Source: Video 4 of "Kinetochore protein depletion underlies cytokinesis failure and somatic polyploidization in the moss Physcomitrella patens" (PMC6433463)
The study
The kinetochore is the protein complex that connects chromosomes to spindle microtubules. The authors put fluorescent tags on conserved kinetochore proteins in living moss cells, film them through division, and separately test what the proteins do by knocking them down with RNAi.

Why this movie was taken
It is part of the basic description of where these proteins are located, in cells without RNAi. Four moss lines are shown, one per row from top to bottom: Mis12-mCherry, KNL1-Citrine, Nuf2-Citrine and SKA1-Citrine. Columns from left to right: tagged protein (green), microtubules (magenta, labelled MTs), and merged. Colours are assigned for display: microtubules are marked by GFP-tubulin in the Mis12 line and mCherry-tubulin in the others. The tags were inserted at the genes' own loci. Chloroplasts are autofluorescent and can also appear in the images. Protonemal cells, single focal plane, one image every 30 s; the clock is in min:sec. Scale bar 10 µm.

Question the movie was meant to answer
Where is each of the four proteins during cell division, and does its location or brightness change over time relative to the microtubules?

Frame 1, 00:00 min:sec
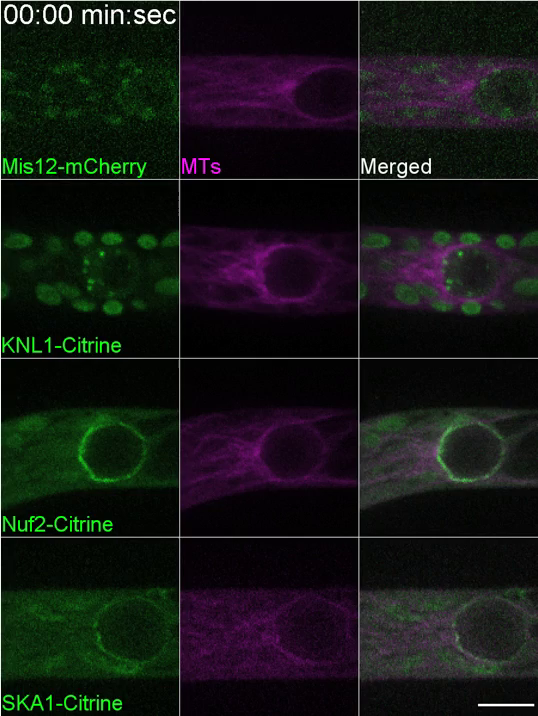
These are moss protonemal cells, tip-growing filament cells that divide without centrosomes. Their spindle microtubules must therefore organise around the nucleus and, once the envelope opens, attach to the chromosomes at kinetochores. In other eukaryotes, Mis12 links the kinetochore to centromeric chromatin, KNL1 is a platform for checkpoint proteins, Nuf2 belongs to the Ndc80 complex that grips microtubules, and SKA1 strengthens that grip. With each gene tagged at its own locus, the movie asks when each protein joins the kinetochore and whether it stays.

All four cells are still before nuclear envelope breakdown, probably in late G2 or prophase: tubulin is excluded from a round nucleus and gathers around it, denser on one side in most rows. The proteins already differ. KNL1 forms discrete puncta just inside the nuclear edge facing the denser microtubules, probably centromeres, while the larger ovals outside are autofluorescent chloroplasts. Nuf2 is shut out of the nucleus, present in the cytoplasm and concentrated in a rim at the envelope. SKA1 is similarly excluded, with a fainter, patchy rim. Mis12 signal is weak, and its faint nuclear specks cannot be securely called kinetochores yet. Nuf2 and SKA1 may thus need envelope breakdown to reach chromosomes, which later frames can test.

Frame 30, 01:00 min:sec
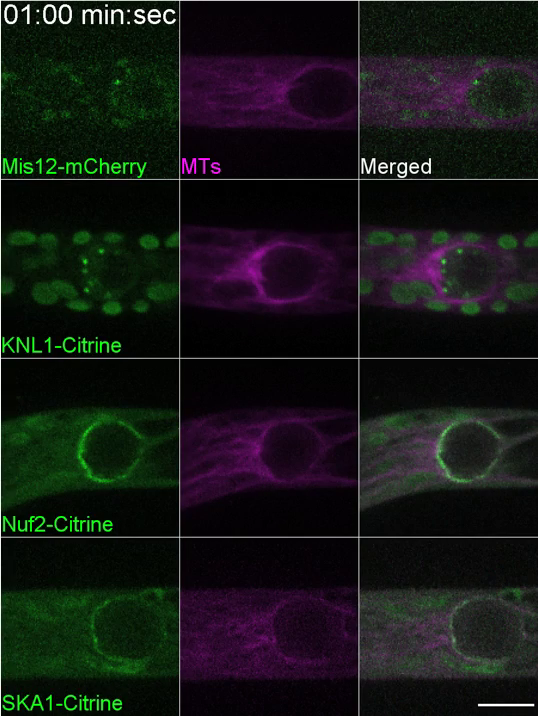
All four nuclei are still closed, with tubulin, Nuf2 and SKA1 kept outside, so the cells remain before envelope breakdown and no kinetochore can yet be gripping spindle microtubules. In the KNL1 cell, microtubules gather more tightly into a dense cap against one side of the nucleus. This is probably prophase reorganisation of the perinuclear array ahead of spindle assembly, done without a centrosome.

Mis12 now shows at least one distinct punctum at the nuclear edge nearest the denser tubulin, and it persists from 00:30. It resembles the KNL1 spots, which makes a centromere plausible, but a single focal plane cannot separate new loading from a centromere drifting into focus. The KNL1 puncta hold nearly the same places along the nuclear edge, as expected for sites anchored on chromatin rather than freely diffusing particles. Nuf2 and SKA1 keep their rims and form no spots inside the nucleus, which still fits the idea that they wait for the envelope to open.

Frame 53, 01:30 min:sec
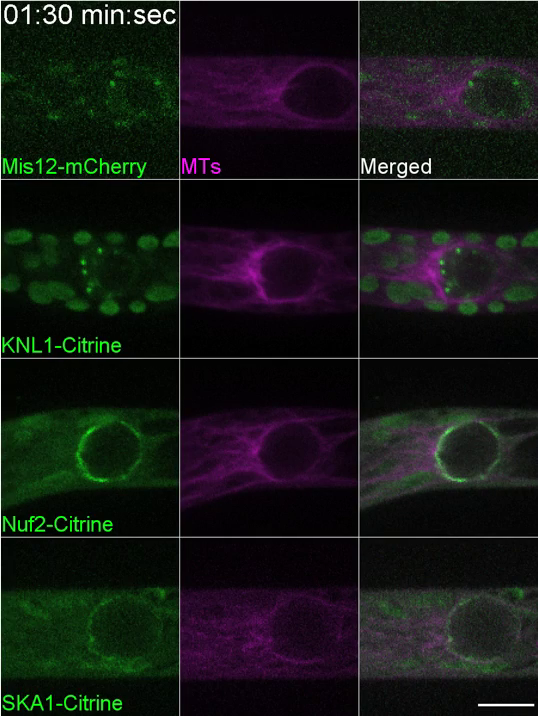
All four cells are still in prophase, because tubulin, Nuf2 and SKA1 remain shut out of intact nuclei. Thirty seconds brings no step toward envelope breakdown, so any chromosome-bound Mis12 or KNL1 is there before spindle microtubules can reach it.

The Mis12 cell adds the most: a second punctum is now clear at the nuclear edge away from the denser tubulin, while the first persists. Two discrete spots at the nuclear periphery strengthen the centromere reading, and show that these sites need not all face the microtubule-rich side. The second has probably drifted into the focal plane, though new loading is possible. KNL1 puncta stay in their row beneath the microtubule cap with only slight shifts, consistent with anchoring to chromatin.

Nuf2 still coats the envelope, most strongly on the side where microtubules converge. It could be bound to the envelope itself or to perinuclear microtubules, and its location alone cannot tell which. SKA1 keeps its weaker, patchy rim.

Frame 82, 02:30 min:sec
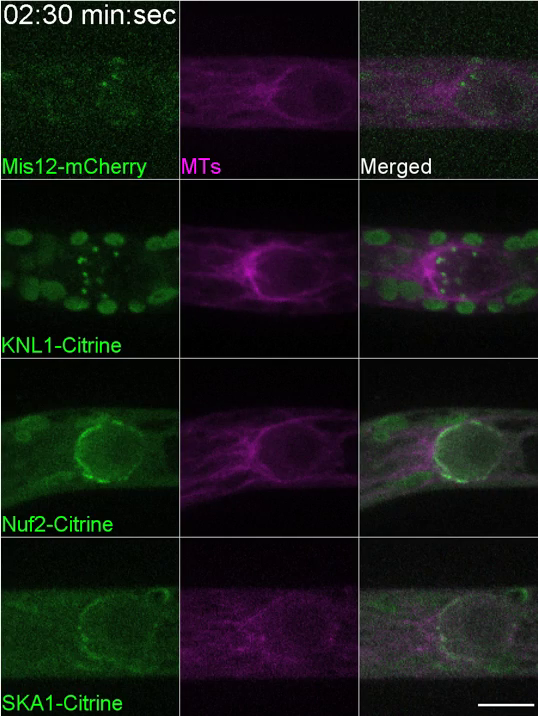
The nuclear barrier fails in all four cells between 02:00 and 02:30, marking the start of envelope breakdown. Soluble tubulin seeps into the formerly dark nuclei, and Nuf2 floods its nucleus within one 30 s interval; SKA1's interior also fills, more faintly. Such abrupt, even filling suggests lost permeability rather than slow import. The shared timing probably reflects how the movies were aligned.

Entry is not yet loading: Nuf2 is diffuse inside, without clear kinetochore spots. Its rim persists but becomes broken, weakest away from the converging microtubules, so part of this pool is still held on envelope remnants or perinuclear microtubules. SKA1 likewise keeps a beaded rim on the microtubule-rich side, which could be envelope or early kinetochore signal.

KNL1 puncta, steady until 02:00, now appear in greater number and deeper inside the nucleus. Chromosomes have probably shifted as the envelope gave way, bringing more centromeres into focus. Mis12 spots lie on the microtubule-rich side; the opposite one is no longer evident, probably out of focus.

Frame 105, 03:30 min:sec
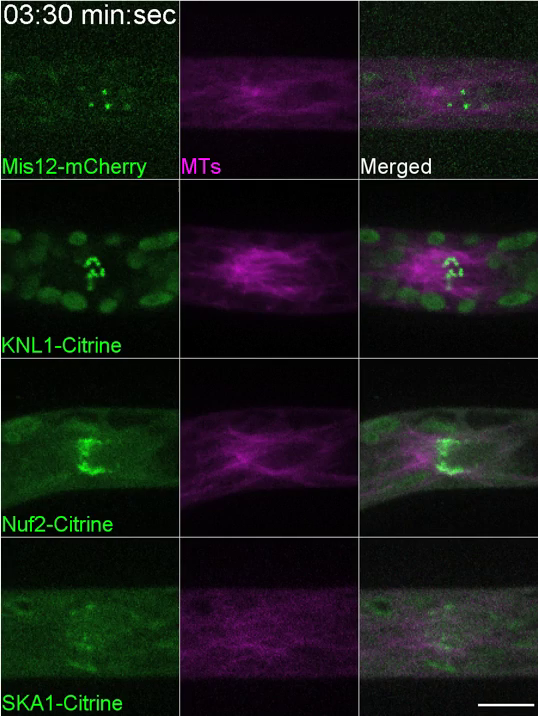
The cells enter prometaphase: microtubules invade the former nuclear space, and kinetochores are drawn together as a spindle forms. In the KNL1 cell, bundles first reach in from the dense cap by 03:00. By 03:30 they run through the whole region, and the scattered KNL1 puncta have gathered into a compact cluster. Microtubule capture probably drives this, though collapse of the nuclear space could contribute. KNL1 signal in the plane roughly doubles, but a CENP-C cell filmed the same way shows a large rise too, so crowding into focus explains much of it.

Nuf2 changes most. Its rim disappears from the far side by 03:00, then the rest contracts into a bracket of clumps carrying about twice the signal of the earlier rim. The diffuse pool does not fade; it stays above the cytoplasm, so the bracket probably recruits Nuf2, though envelope remnants may be included. SKA1 enters more slowly, reaching cytoplasmic level inside only by 03:30, as its rim gives way to weak spots at the forming spindle. Mis12 spots are now clearer and lie beside the microtubule focus, supporting their identity as kinetochores.

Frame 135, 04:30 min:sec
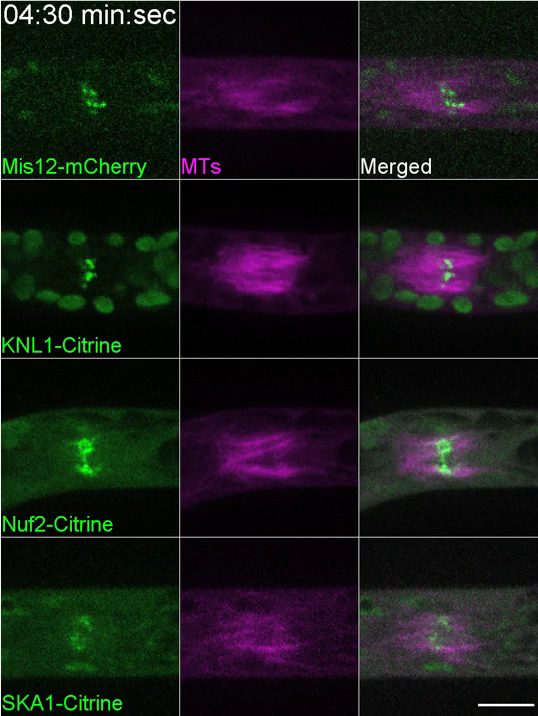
The cells move through prometaphase toward metaphase as kinetochores congress to the middle of an increasingly bipolar spindle. By 04:00 the KNL1 cluster has narrowed into a short band across the spindle axis, and by 04:30 dense parallel bundles flank it on both sides. The array is still lopsided, reaching about 8 µm from the kinetochores on its original side and 5 µm on the other, so chromosomes may be held from both poles before the spindle itself is symmetric; attachments are not resolved here.

Nuf2's bracket closes into a clumped bar by 04:00, its arms drawn in toward the bundles' midzone, and its signal is the highest so far. Moving like KNL1, most of this pool is probably on kinetochores, which weakens the envelope-remnant alternative. Mis12 spots are more numerous but scattered at 04:00, then line up in an oblique row by 04:30.

SKA1 gathers into a faint central cluster as spindle fibres become distinct, consistent with kinetochore recruitment alongside microtubule attachment. The elongated patch near that cell's edge stays outside the spindle and is probably a chloroplast.

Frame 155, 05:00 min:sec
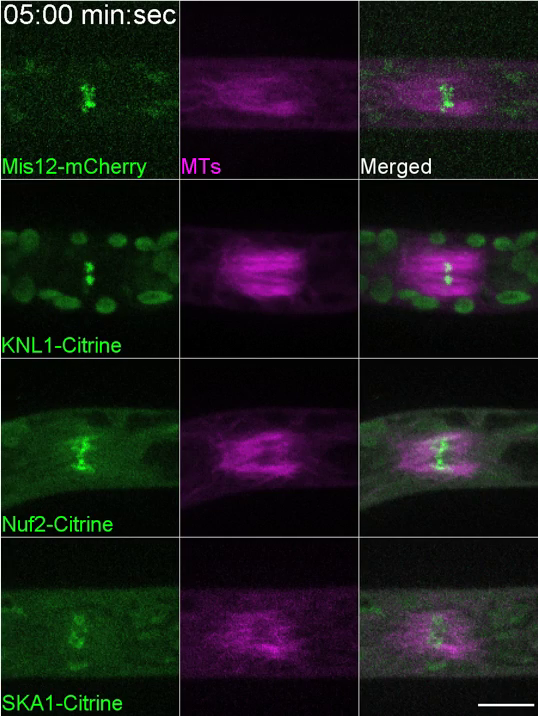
The cells reach, or come very close to, metaphase as kinetochores settle onto the spindle midplane. The Mis12 sites straighten from an oblique row into a compact bar across the spindle axis, and the KNL1 sites tighten into two small clumps in the same plane. Such narrowing along the axis is expected when sister kinetochores are pulled toward opposite poles with balanced force, though individual sister pairs are not resolved.

The KNL1 cell's spindle becomes blockier, but it is not yet symmetric: its bundles reach about 7.5 µm from the kinetochores on the originally dense side and 5 µm on the other. Alignment therefore comes before the spindle has equal halves. Nuf2 stays in its midzone bar but begins to dim, and short extensions still run along the flanking bundles, so alignment may be less complete there, or some Nuf2 may lie beside microtubules. SKA1 forms a faint column across its spindle, strengthening the case for kinetochore recruitment. All four proteins now share the midzone, with no sister separation yet.

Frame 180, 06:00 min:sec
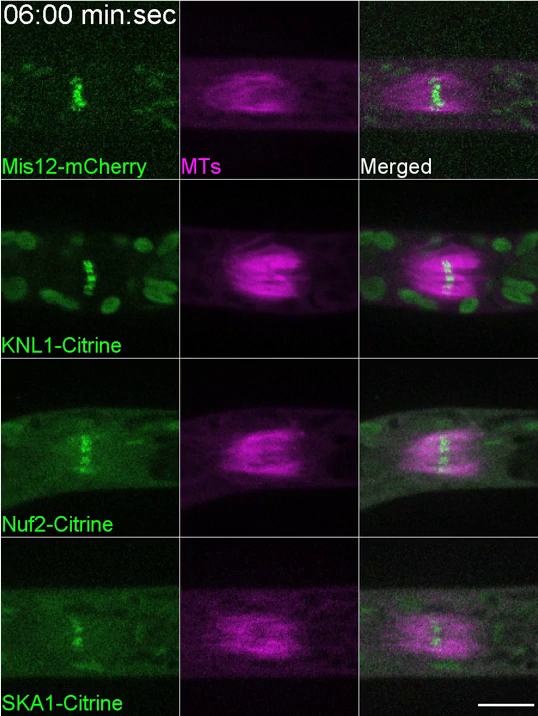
The cells are now in metaphase, with kinetochores held in a single plate and no sister separation by 06:00. Opposing microtubule pulls have probably balanced, while the cells may still be completing attachments before anaphase. Mis12 sites form a narrow column, which shifts about 1.5 µm with its spindle toward the originally microtubule-rich side. The KNL1 plate lengthens from two clumps to a row of several across the spindle, more likely because additional kinetochores reach the plate or enter the focal plane than because of new KNL1 loading.

Nuf2 changes most: its short extensions along the flanking bundles largely disappear by 06:00, leaving a straight row of spots about a quarter dimmer than at 05:00. The surrounding Nuf2 pool hardly changes and KNL1 does not dim, so bleaching is unlikely; part of the early Nuf2 may be released as attachments mature, or may leave the focal plane. SKA1 stays weak but narrows to the same plane, with no clear surge at alignment.

Bundles in the KNL1 and Nuf2 cells converge toward one pole but end bluntly at the other, so their spindles are bipolar but unevenly focused.

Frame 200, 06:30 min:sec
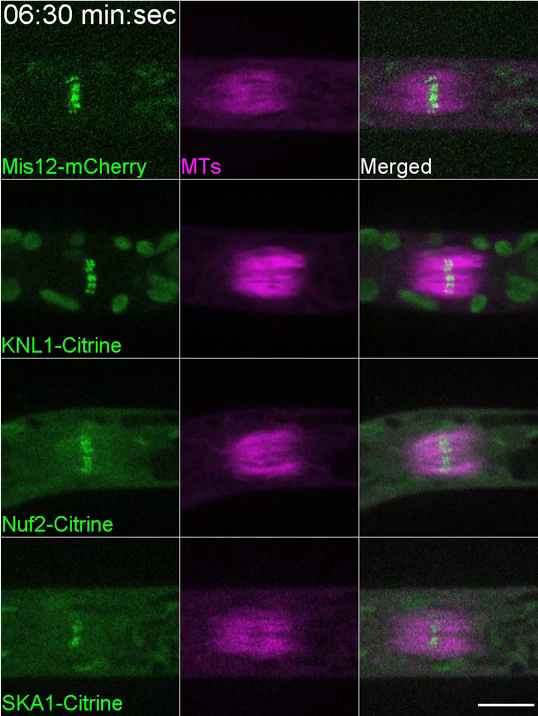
The cells hold in metaphase while their spindles become more compact around an aligned plate. All four proteins stay at the midplane, which suggests stable kinetochore association rather than a brief visit during attachment. Mis12 loses its offset foot and forms a straighter column. In places, the Mis12 and KNL1 plates now resolve into side-by-side spots along the spindle axis, probably sister kinetochores facing opposite poles under tension. Their spacing is still close to the resolution limit and the two sets have not moved apart, so this is not anaphase.

The KNL1 cell's tapered end becomes blunter, although that half-spindle is still the longer one, at about 6 µm against 5 µm. The Mis12 spindle loses length mainly from its long, originally dense side, probably as microtubules keep turning over and being re-sorted, although tilt in the focal plane could contribute. Nuf2 at the plate continues to dim slightly while the pool around it barely changes. SKA1 shows no clear gain or loss and is still weak over its cytoplasmic pool.

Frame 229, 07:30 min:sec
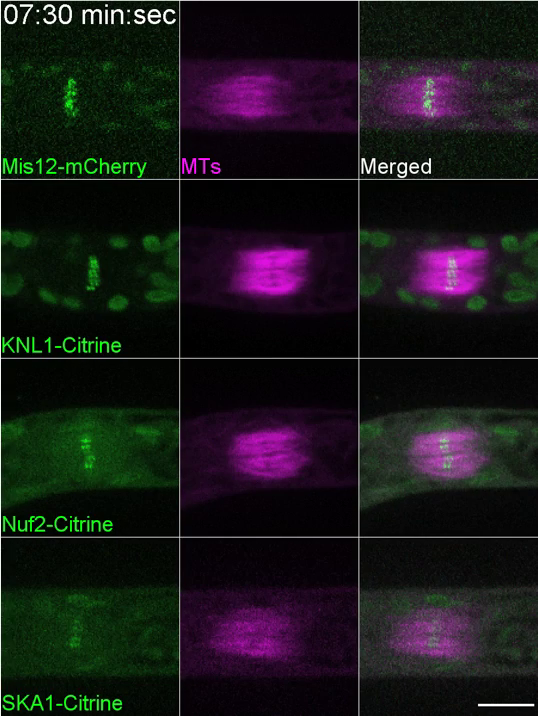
The cells remain in metaphase, and their sister kinetochores now look increasingly like pairs under tension. By 07:30 the KNL1 plate resolves along most of its length into two closely spaced, parallel columns facing opposite poles. Nuf2 spots also look side by side in places. This strengthens the sister-pair reading from 06:30, but neither set moves toward its pole, so cohesion probably still holds and anaphase has not begun.

The plate is held under force rather than frozen. The Nuf2 row tilts and buckles by 07:00, then straightens by 07:30 with a gap in the middle, while its spindle rounds into a more even barrel with nearly equal halves. Small imbalances in microtubule pulling are probably being corrected, though spindle rotation through the focal plane could look similar. Nuf2 on the plate has fallen to about half its prometaphase level.

SKA1 spreads from two clumps into a longer, fainter column. Cytoplasmic SKA1 and tubulin dim together in that cell at 07:30, so a focus or detection change explains at least part of the drop. It shows no late-metaphase surge, and Mis12 stays at the midplane throughout.

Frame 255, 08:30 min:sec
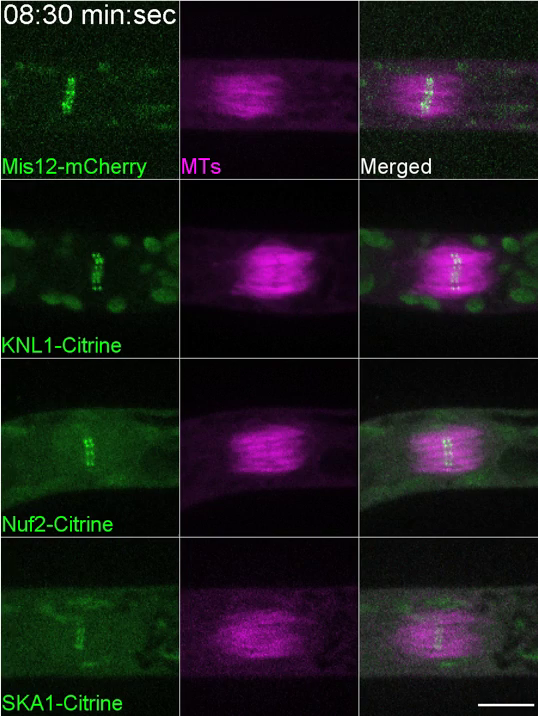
The cells are still in metaphase, with sister kinetochores pulled toward opposite poles but probably still held together by cohesion. Nuf2 now gives the clearest evidence: by 08:30 its spots form two parallel columns of matched pairs just under 1 µm apart, and the mid-plate gap has closed. Its brightness has levelled off. KNL1 keeps its paired columns and Mis12 resolves into a similar double row. The columns stay close together, with no sustained poleward movement, so anaphase has not begun.

The plates keep adjusting under load. The KNL1 plate bends at 08:00 and is straighter by 08:30, while the Nuf2 spindle is skewed at 08:00, then becomes a blunt-ended barrel of nearly parallel bundles. The Mis12 spindle also looks blunter. Microtubule turnover and sliding probably rebalance the forces, though focal tilt may contribute.

SKA1 stays dim at 08:00 and is a narrow midplane column by 08:30. Its cytoplasmic signal recovers at 08:30 but the plate itself hardly brightens, so detection explains the cell-wide dip; fewer kinetochores in focus or a real decrease could explain the weak plate.

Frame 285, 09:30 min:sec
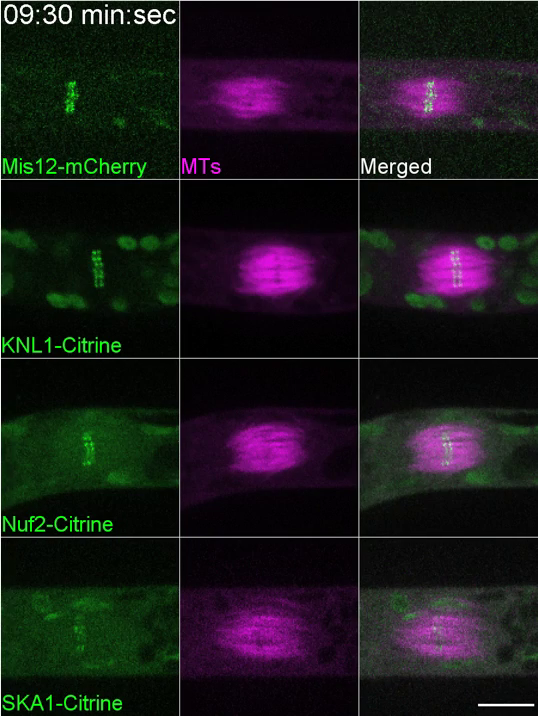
The cells are still in metaphase, their sister kinetochores under tension but not released. KNL1 now gives the fullest picture: by 09:30 its paired spots run the length of the plate as two nearly straight, parallel columns, with no sustained widening between them. Mis12 keeps its oblique double row at 09:00, then straightens across the spindle by 09:30, while the Nuf2 columns bow slightly but stay paired.

The spindles round up by 09:30, with bundles converging gently toward both ends in the KNL1 and Nuf2 cells. In the KNL1 cell, tubulin looks slightly weaker in a thin line at the plate. Kinetochore fibres from opposite poles probably end there on facing sisters, although chromatin could also exclude microtubules.

SKA1 remains faint, but its column now breaks into spots that look side by side in places. This is the first hint that it sits on both sisters, as expected of a kinetochore protein, and it still shows no surge before anaphase.

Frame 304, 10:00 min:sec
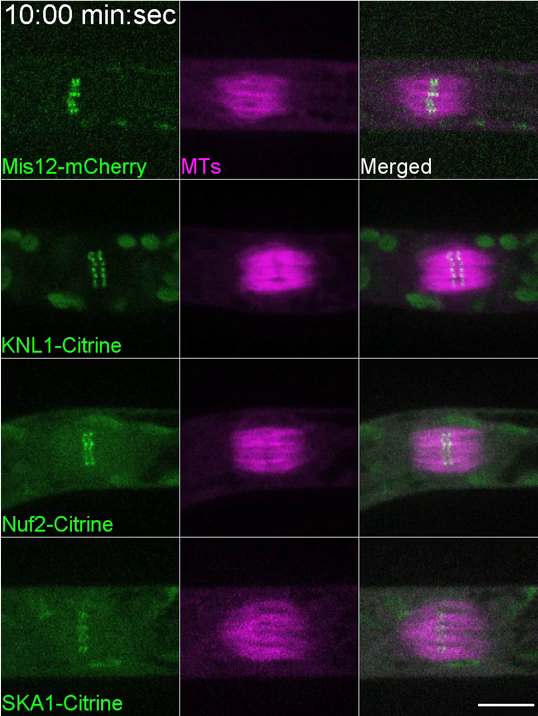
The KNL1 cell is probably starting anaphase, with its sister kinetochores beginning to move toward opposite poles. Its two KNL1 columns stood about 1 µm apart at 09:30 and are now clearly further apart along most of the plate, the largest gap so far. Cohesin cleavage by separase, which releases sisters in other eukaryotes, would explain a coordinated widening. A brief stretch under tension is still possible until the gap keeps growing. KNL1 stays bright on both sets, so it is not lost as they part.

The other cells still look metaphase. Nuf2 pairs keep nearly the same spacing while their spindle becomes a blunt barrel of parallel bundles. Mis12 sites regroup into clumps of side-by-side spots without clear separation. SKA1 now forms a longer, more continuous column in a broader spindle with thicker bundles. Nearby chloroplasts also change appearance, so a focal shift is likelier than new SKA1 loading.

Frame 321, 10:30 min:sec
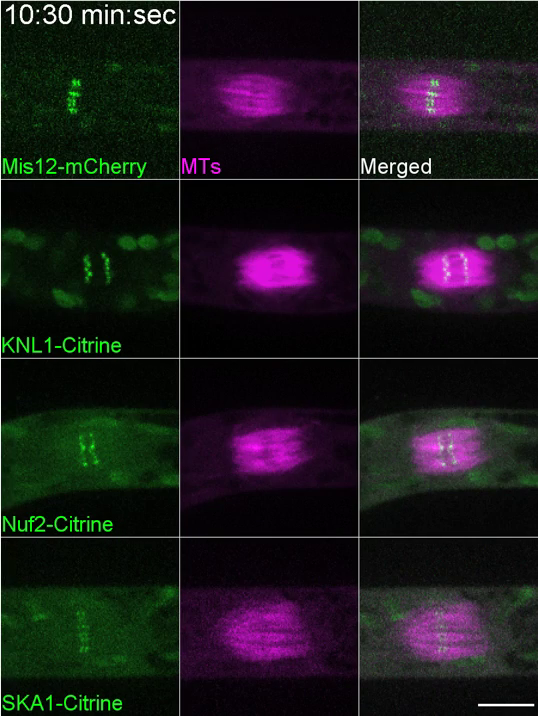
The KNL1 cell is now clearly in anaphase, so the widening at 10:00 was sister separation rather than a brief stretch. Its two KNL1 columns move from nearly 2 µm to a little over 3 µm apart in 30 s, and together along their whole length, as expected if cohesion is lost almost at once on all chromosomes. The spindle barely lengthens, so kinetochore fibres are probably shortening (anaphase A) rather than the poles moving apart. A tubulin-poor patch opens between the sister sets, perhaps where chromosome arms trail.

The Nuf2 cell is probably just starting: its columns part at both ends and less in the middle, giving a waisted outline. Sisters there may separate slightly out of step, or the plate may be tilted. KNL1 and Nuf2 remain bright on both moving sets, so neither leaves at anaphase onset.

Mis12 and SKA1 still mark metaphase plates. Mis12 spots are cleaner side-by-side pairs, and SKA1 now looks more plainly paired, strengthening the case that it occupies both sisters.

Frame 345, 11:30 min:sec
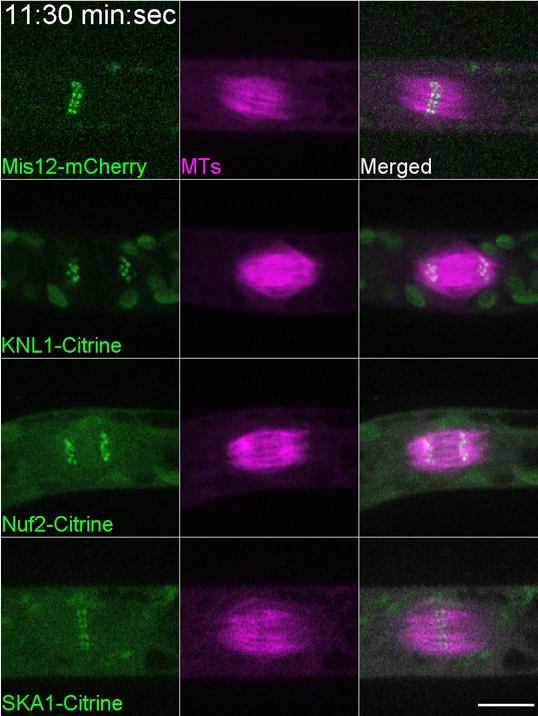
The KNL1 and Nuf2 cells carry their sister chromosomes toward opposite poles by anaphase A. The KNL1 sets go from a little over 3 µm apart to about 6 µm at 11:00 and 9 µm at 11:30, so each travels roughly 3 µm/min. The spindle lengthens by only about 1.5 µm, so kinetochore fibres must be doing most of the shortening. The Nuf2 sets reach about 6.5 µm, confirming that the waisted outline at 10:30 was anaphase onset.

KNL1 and Nuf2 remain clear on the moving kinetochores, which fits a lasting microtubule grip. The KNL1 sets gather into clumps as their fibres converge near the poles.

Microtubules now span the midzone between the sister sets. The tubulin-poor patch in the KNL1 cell has filled, and thin parallel bundles cross the Nuf2 midzone. These probably include overlapping interpolar microtubules that could later contribute to the phragmoplast.

Mis12 and SKA1 still mark metaphase plates. SKA1's double column is clearer but no wider, so those sisters remain joined.

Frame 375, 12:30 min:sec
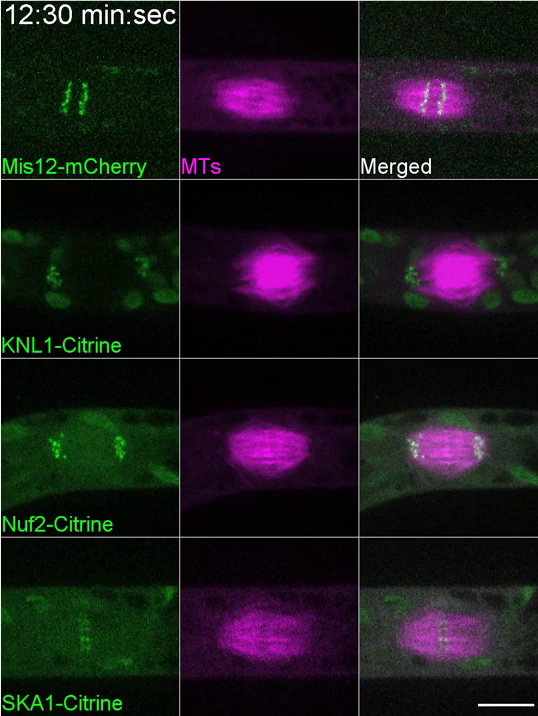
The Mis12 cell releases its sister chromatids. Its columns widen from a little under 1 µm to about 1.3 µm by 12:00, then stand about 3 µm apart at 12:30 as two nearly straight, parallel lines, again suggesting near-synchronous cohesin loss. Mis12 stays on both sets, so like KNL1 and Nuf2 it is not shed at anaphase onset.

The Nuf2 sets widen from about 6.5 to nearly 12 µm while the spindle lengthens by only about 1 µm, bringing them to its ends by anaphase A. The KNL1 sets move at nearly 4 µm/min each and reach 16–17 µm apart, just outside the ends of the dense tubulin array. Their kinetochore fibres have probably largely depolymerised, and the last travel, slightly past the former poles, may include some pole separation. KNL1 remains on the clustered chromosomes but dimmer, through partial loss, bleaching or focus.

Meanwhile microtubules in the KNL1 cell concentrate into a very bright core between the sets, probably interpolar bundles beginning to form the phragmoplast. SKA1 still marks a faint, paired metaphase plate.

